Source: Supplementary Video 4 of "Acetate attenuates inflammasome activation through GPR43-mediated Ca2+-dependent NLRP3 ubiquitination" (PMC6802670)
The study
The authors treat cultured mouse macrophages with acetate, a short-chain fatty acid, and test whether and how it affects the NLRP3 inflammasome, including a possible role for calcium signalling.

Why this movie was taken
It is one of four calcium recordings of LPS-primed macrophages (peritoneal macrophages, according to the figure legend). Cells were loaded with Fluo 4-AM (green, brighter when cytosolic calcium rises), treated with or without 20 mM acetate for 30 min, treated with 2-APB (50 µM, used to block the IP3 receptor) for 15 min where applicable, and stimulated with nigericin (20 µM). The caption does not say which combination this video shows; as the last of four it may be acetate plus 2-APB, but this is unsure. Single panel, inverted widefield fluorescence microscope, excitation 485 nm, emission 520 nm. Frame interval, duration, moment of nigericin addition and scale are not given.

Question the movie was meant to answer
Does cytosolic calcium in the macrophages change during the recording, in which cells, and with what time course?

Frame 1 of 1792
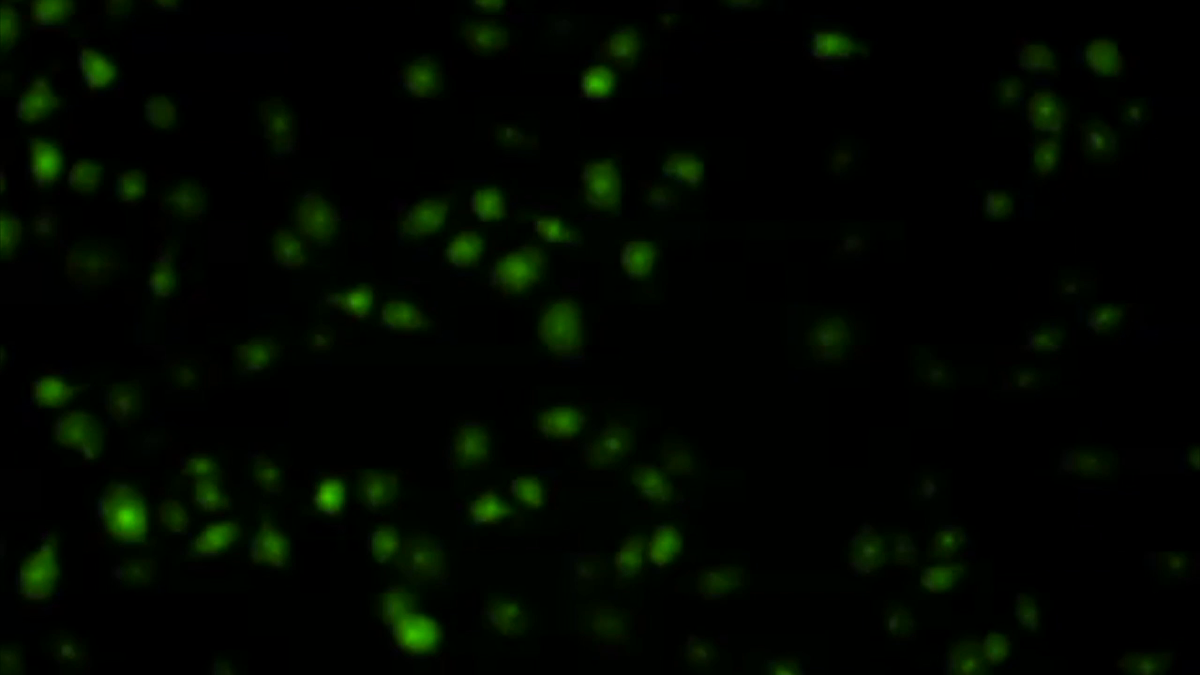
These are LPS-primed mouse macrophages, whose Fluo-4 reports free calcium in the cytosol. A resting macrophage normally holds that calcium near 100 nM by pumping it out across the plasma membrane and into the endoplasmic reticulum; IP3 receptors can release the ER store, and the emptied store then opens calcium entry from outside. Priming is known to raise NLRP3 and pro-IL-1β. Nigericin, a potassium/proton ionophore, then drives potassium out of the cell, which triggers inflammasome assembly, and calcium signals have been proposed to help. The experiment asks whether acetate alters that calcium response and whether IP3 receptors are involved, although 2-APB also affects store-operated channels.

At this first time point the macrophages are mostly separate, some rounded and some drawn out into a short tapering process, and nearly all retain dye, so their membranes are probably intact. Their Fluo-4 signal is mostly dim to moderate, with a few much brighter cells, which fits a population near baseline. Because Fluo-4 is not ratiometric, the brighter cells may have higher calcium, more dye or simply a thicker, rounder body. Brighter centres probably mark the thick perinuclear region or nucleus. One frame cannot show whether nigericin has been added; each cell's later change from its own starting level will be the informative measure.

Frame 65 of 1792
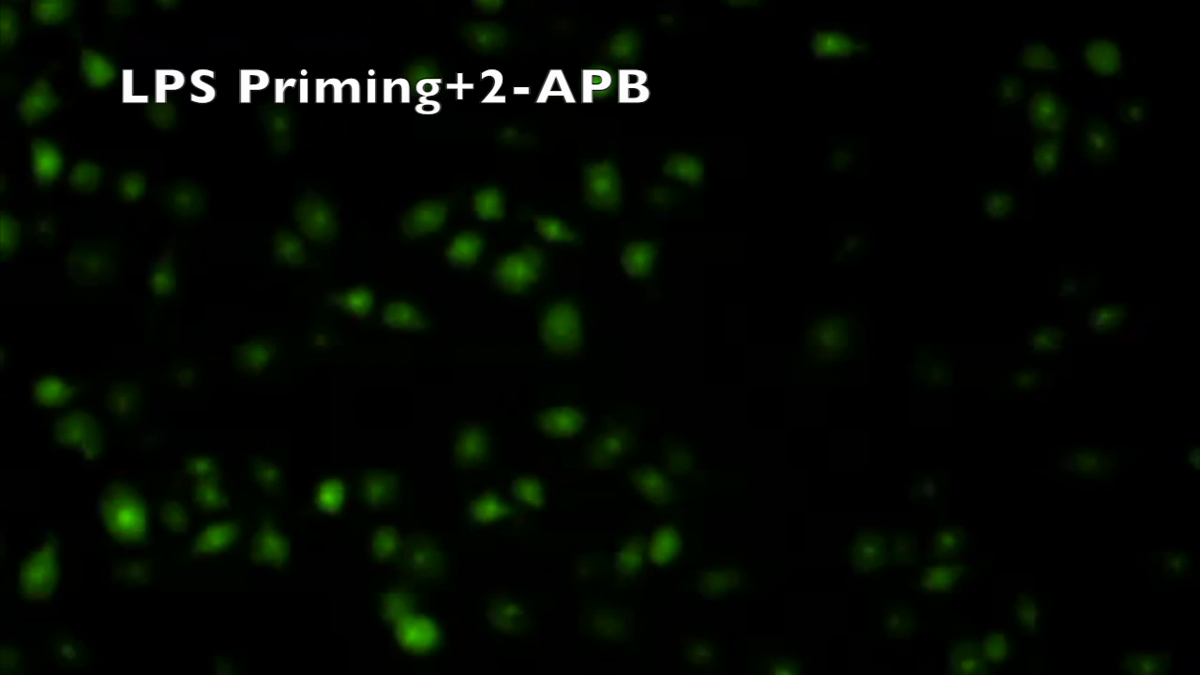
The macrophages are holding their calcium steady: no cell flashes, no wave passes between neighbours, and each cell keeps roughly its own starting Fluo-4 level, shape and position. The faintest cells look marginally dimmer, which is more likely dye bleaching than a real fall in calcium.

The on-screen label now gives the condition as LPS priming plus 2-APB. It does not mention acetate, so this is probably the inhibitor arm without acetate rather than the acetate plus 2-APB combination the background suggested. It does not mention nigericin either, so these frames may precede the stimulus.

With 2-APB on board, IP3 receptors should be less able to release ER calcium, and store-operated entry is probably reduced too. The quiet baseline fits that, but resting macrophages without the drug could look the same, so it does not yet show that the block works. The persistent brightness differences between cells probably reflect dye loading and thickness more than ongoing calcium signalling.

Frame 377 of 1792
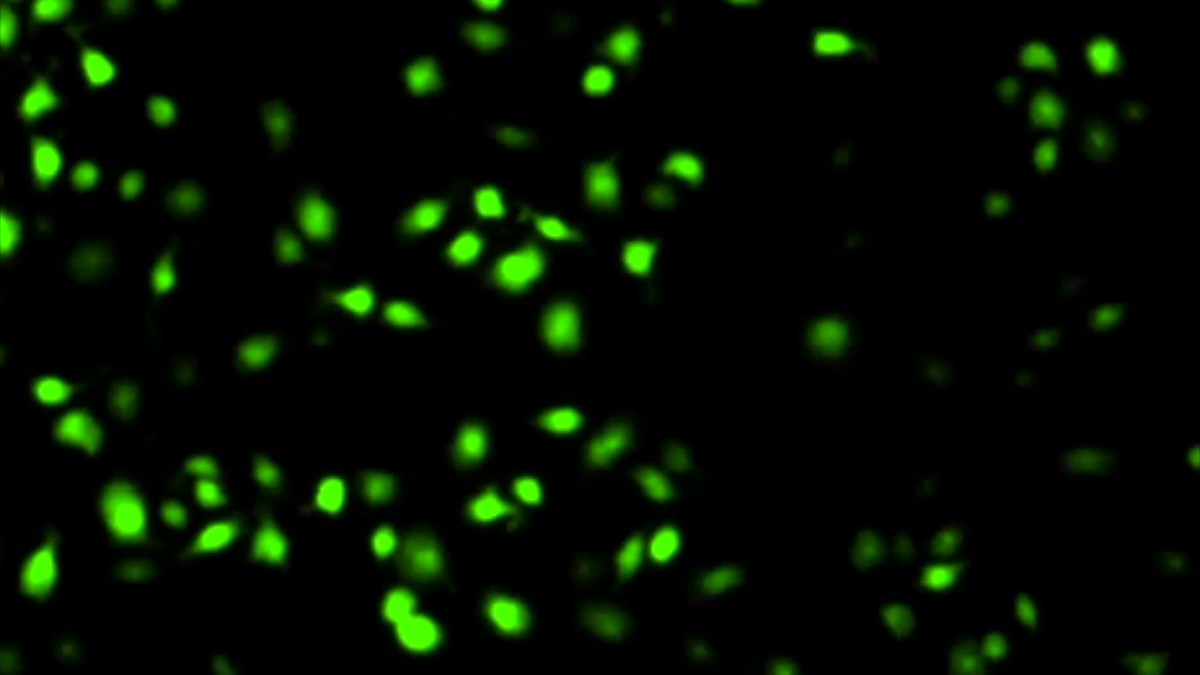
The macrophages have now been given nigericin and answer with a large, sustained rise in Fluo-4 signal, which probably reports climbing cytosolic calcium. The on-screen label announces the addition from about frame 142 to 232. As it appears, all cells dim together by about 15%, more likely an optical or display disturbance than a calcium fall. A minority then brighten almost at once, some relaxing partly before climbing again; most start near 200–230 and reach half their rise around 244. Neighbours start at different times and no front crosses the field, so each cell seems to respond on its own. By 376 the average cell is nearly three times its starting level and almost none is left out, though some only double and the brightest saturate.

Nigericin trades cell potassium for protons. In ATP-stimulated macrophages, potassium efflux was needed for sustained calcium entry (PMC5399176), so a similar coupling is plausible here. At 50 µM, 2-APB blocks store-operated entry in other cells (PMC7460636), so calcium probably also arrives by another route, or the block is incomplete. The cells keep their dye, with no sign of widespread lysis.

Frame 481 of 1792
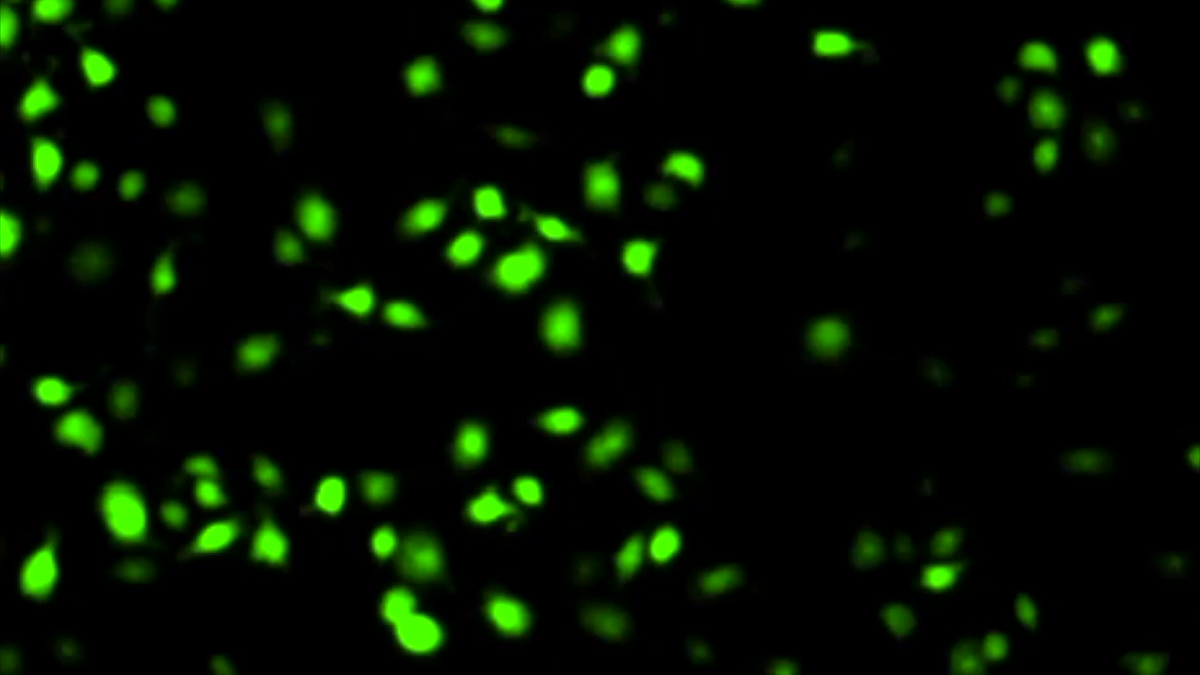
The macrophages are settling onto a plateau after nigericin: the centres of unsaturated cells gain only about 2%, with no oscillation and no wave between neighbours. A flat plateau means that entry into the cytosol and leak from stores now nearly balance removal by the plasma-membrane and ER pumps. A few cells are still climbing, notably the crescent-shaped one in the group across the cell-free gap, which gains about a quarter, and the small dim cell below the angular one near the central cluster. Their lag shows that the response is not synchronised.

Repetitive IP3-driven release would more often give spikes, and none appear, as expected with 2-APB present, though their absence alone does not prove the block. A small further rise in the brightest cells would be partly hidden by saturation. The cells keep their dye and outlines, so there is no sign of pyroptotic lysis.

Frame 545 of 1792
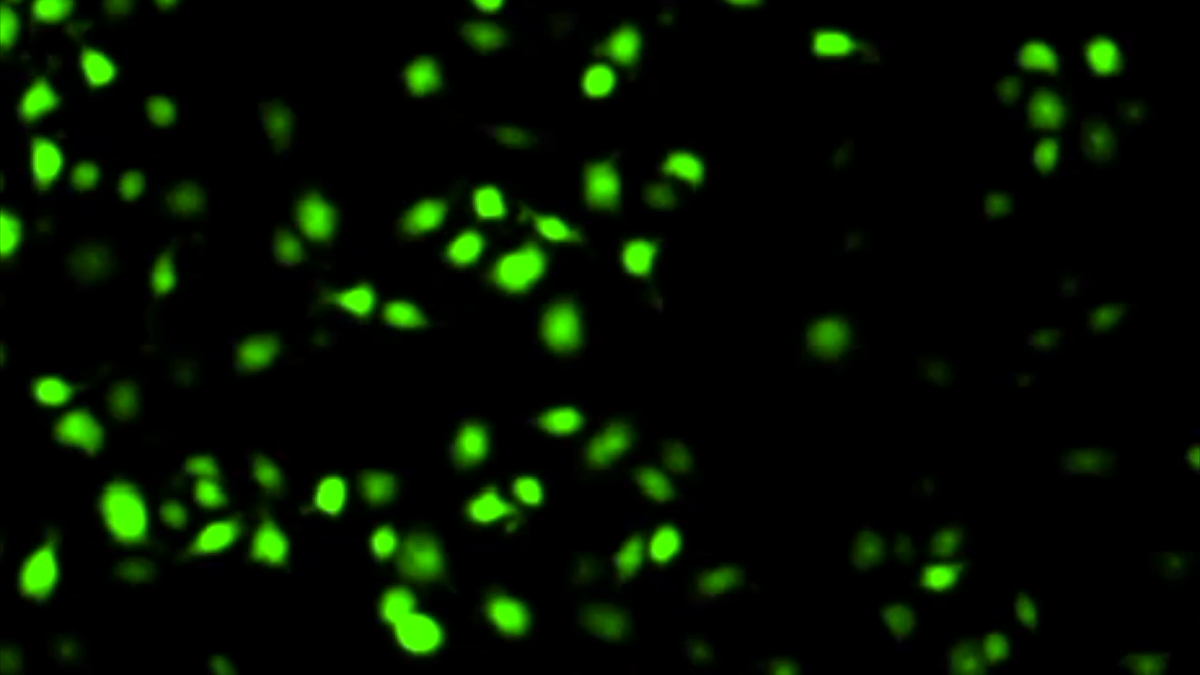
Most macrophages hold the raised calcium level they reached after nigericin: bright, intermediate and faint cells keep their Fluo-4 signal, and none spikes or recruits a neighbour. Only the crescent-shaped cell in the group across the cell-free gap still climbs clearly. One bright rounded cell at the lower edge of the lower group has begun to fall by a few per cent, so decline is possible even while its neighbours stay up.

The general lack of decay is informative. A single release from the ER usually fades as SERCA and plasma-membrane pumps clear the calcium, so a rise that stays this flat needs continuing entry or impaired clearance. With the frame interval unknown, the real duration of the plateau cannot be given.

The lit outlines of unsaturated cells are becoming slightly larger while their centres stay level, which would fit slow spreading or swelling. The cells keep their dye, so there is still no sign of membrane rupture.

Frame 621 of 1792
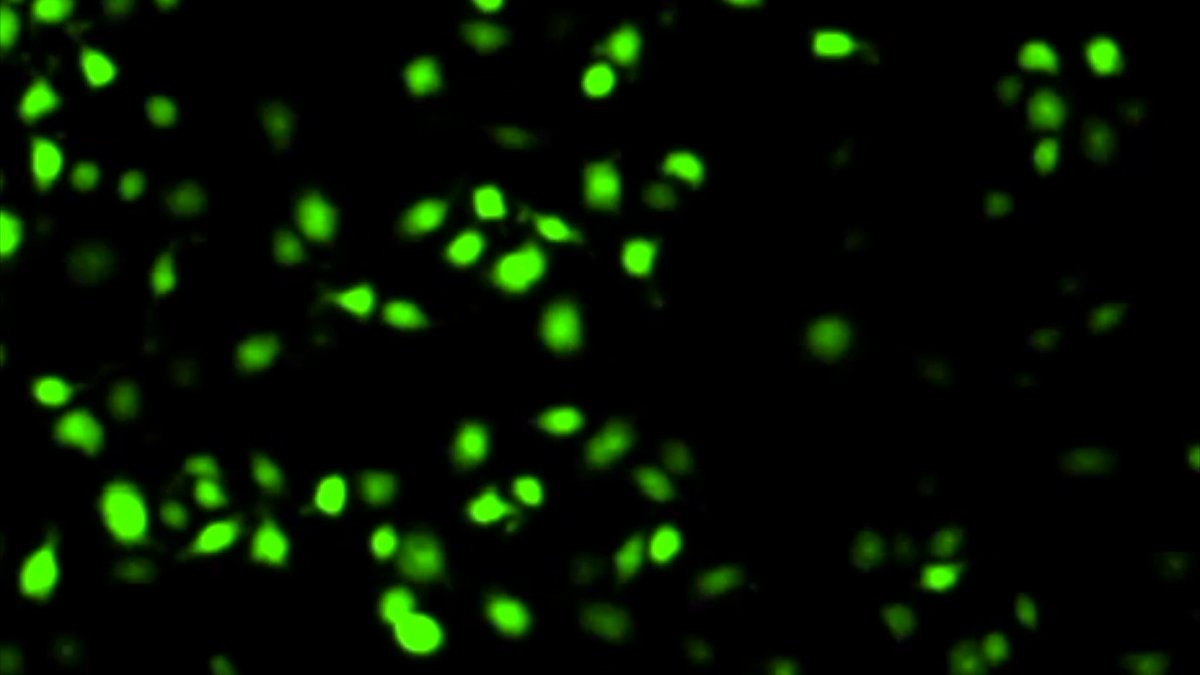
The macrophages keep their raised calcium plateau while their bodies slowly broaden. Cells of intermediate brightness are the most telling, because they are neither saturated nor lost in the background: their centres stay level to within about 2%, so calcium entry and leak still match removal by the pumps at the raised set point. Their lit outlines meanwhile enlarge by nearly a tenth. Spreading on the dish could do this, as could osmotic swelling as nigericin disturbs the ionic balance; a single fluorescence view cannot separate them.

One small cell in the lower-left cluster climbs again by about 13% after a level stretch, so a second, late rise is possible in single cells. The bright rounded cell at the lower edge of the lower group continues to decline slowly. No spike or spread between neighbours accompanies either change.

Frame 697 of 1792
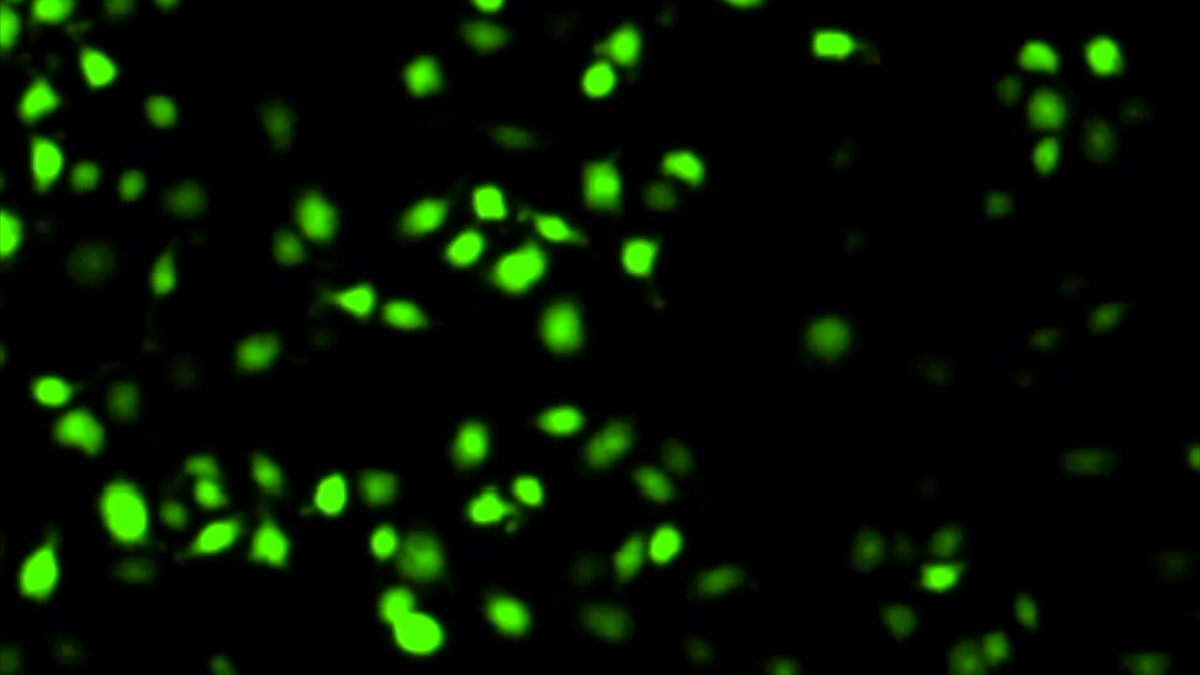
Most macrophages again hold their raised calcium plateau, with level centres and no spike or wave. The exception is the small cell in the lower-left cluster that had started to climb again: it gains a further sixth, so its calcium probably moves to a second, higher level on its own. Its neighbours do not follow.

The bright cells widen a little, their saturated area growing by about 5%, and unsaturated cells also broaden slightly without brightening at their centres. Slow spreading or swelling is therefore the simpler cause, although a modest calcium rise in the saturated cells cannot be excluded. This gradual shape change means that enough time is passing for the plateau to count as a maintained state rather than a snapshot. The cells keep their dye, so nigericin has not yet produced visible lysis.

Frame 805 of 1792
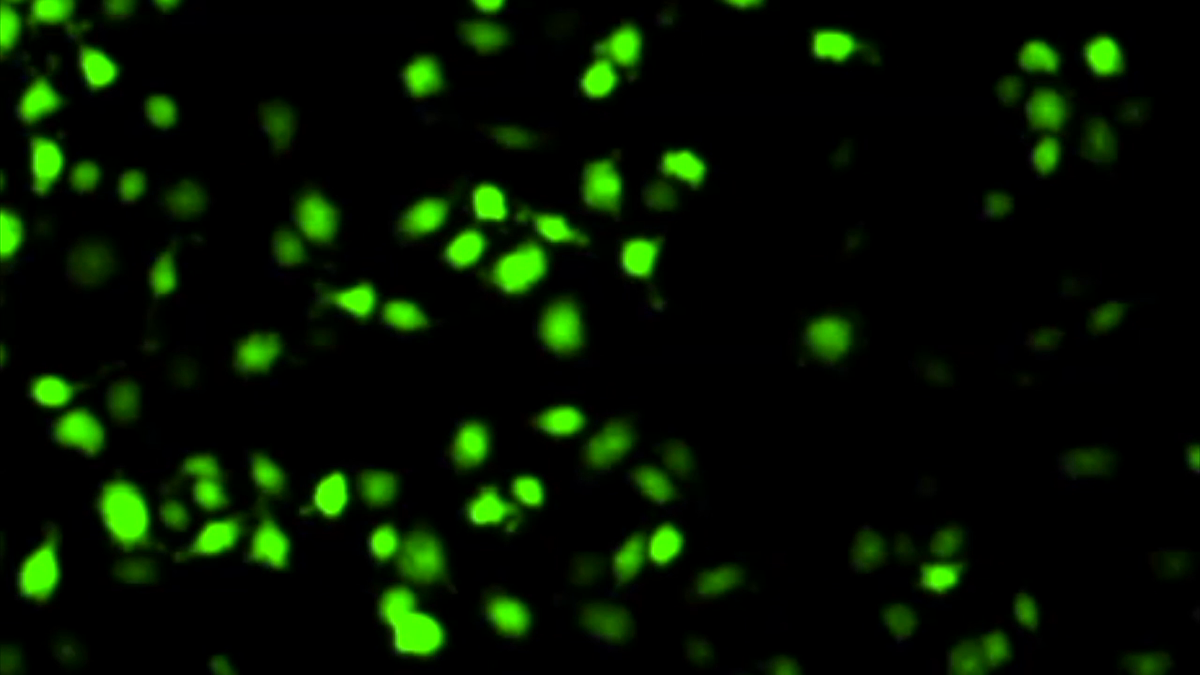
Several macrophages now make a second, late rise above their nigericin plateau. The isolated cell beside the cell-free gap is the clearest: after a level stretch its Fluo-4 signal climbs by nearly 40%, its centre brightening as well as its edges. A cell bordering the open space to the left of the central pair climbs by about a quarter, and others by a sixth. Renewed calcium entry is the likely cause, perhaps as the membrane begins to leak or the pumps tire, though rounding up could add some signal by thickening the cell.

At the same time a few cells turn downward: the small dim cell below the angular one near the central cluster loses about a tenth, and the crescent-shaped cell across the gap starts to fall after its late peak. Rises and falls in different cells together argue against a lamp or display change.

The isolated cell also gains faint specks at its margin, and several cells look more angular, probably from protrusion, retraction or early blebbing. Most of the population stays on its plateau.

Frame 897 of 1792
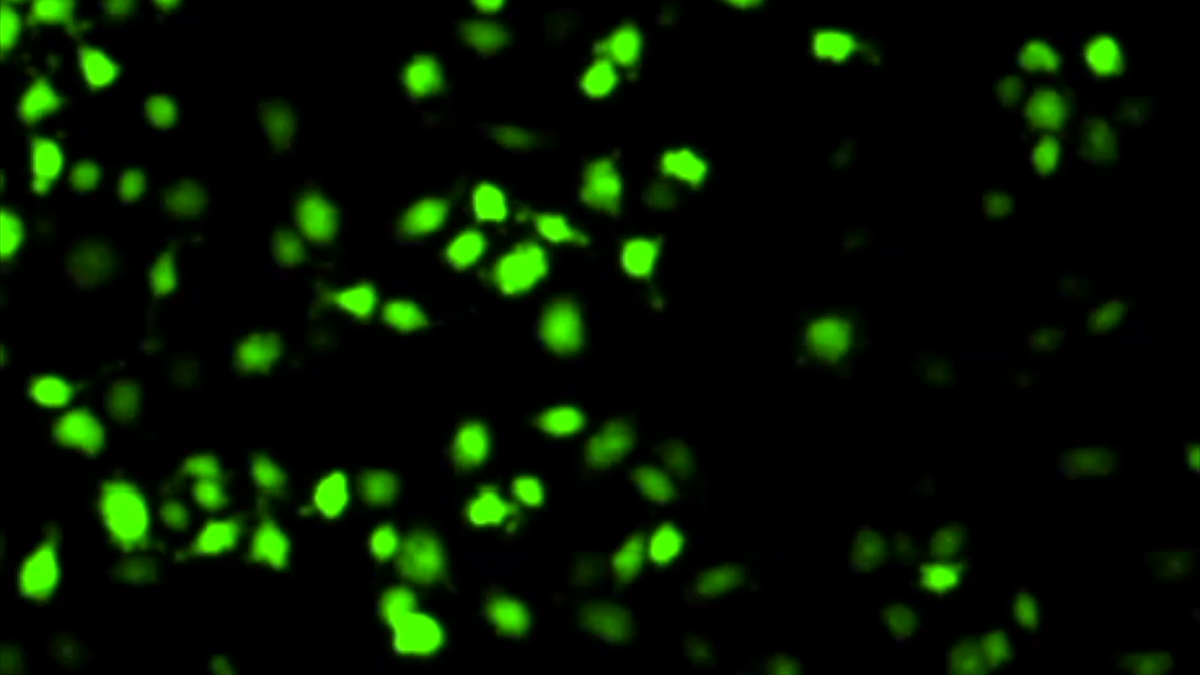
Most macrophages hold their raised calcium level while some reshape their surfaces. The large bright cell in the central cluster goes gradually from a fairly smooth outline to a more lobed one and brightens by about a tenth, its saturated centre spreading. Lobing and brightening together could mean more calcium with actin-driven ruffling, or early blebbing as the membrane is stressed; saturation prevents a clear reading. The cell neither balloons nor loses dye.

The isolated cell beside the cell-free gap is levelling off after its late rise, and another cell in the lower-left cluster completes a similar one. In contrast, the small dim cell below the angular one loses a further fifth, and the crescent-shaped cell across the gap keeps declining. Those falls may be calcium recovery or early dye loss, which single-wavelength Fluo-4 cannot separate.

The large rounded cell just below the lobed one changes only slightly, so the lobed cell sends no visible calcium signal around it.

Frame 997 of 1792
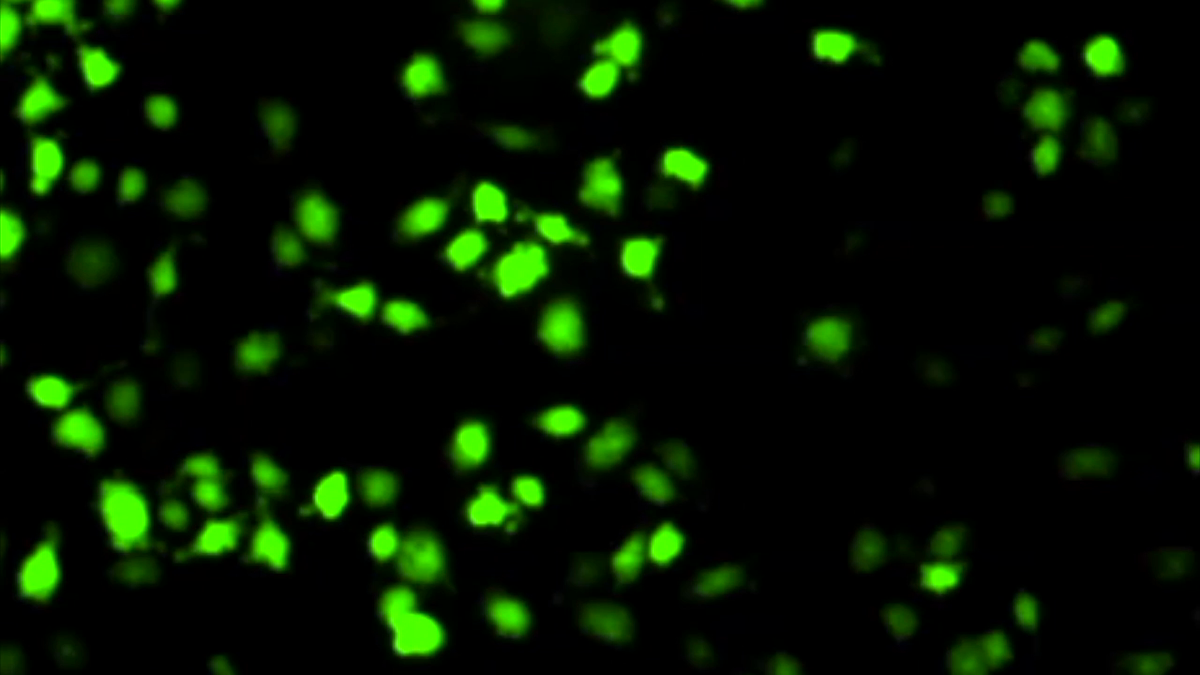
The first macrophage now loses its Fluo-4 signal abruptly. A small dim cell beside the bright group across the cell-free gap rises slightly, then falls by more than half between about 940 and 997, with no further brightening. Such a rapid drop in one cell, while those beside it stay bright, fits dye escaping through an opened membrane better than pumps clearing calcium. The small dim cell below the angular one has fallen by half from its peak, and the crescent-shaped cell, the cell at the open space and the isolated cell beside the gap decline more slowly. Those slower falls could still be calcium recovery.

The lobed cell in the central cluster instead reaches its brightest point, and its margin becomes progressively knobbier with small rounded bumps that persist. This is probably limited blebbing or ruffling, possibly with a further calcium rise. Most other macrophages keep their raised signal, so losses begin cell by cell after nigericin rather than across the field.

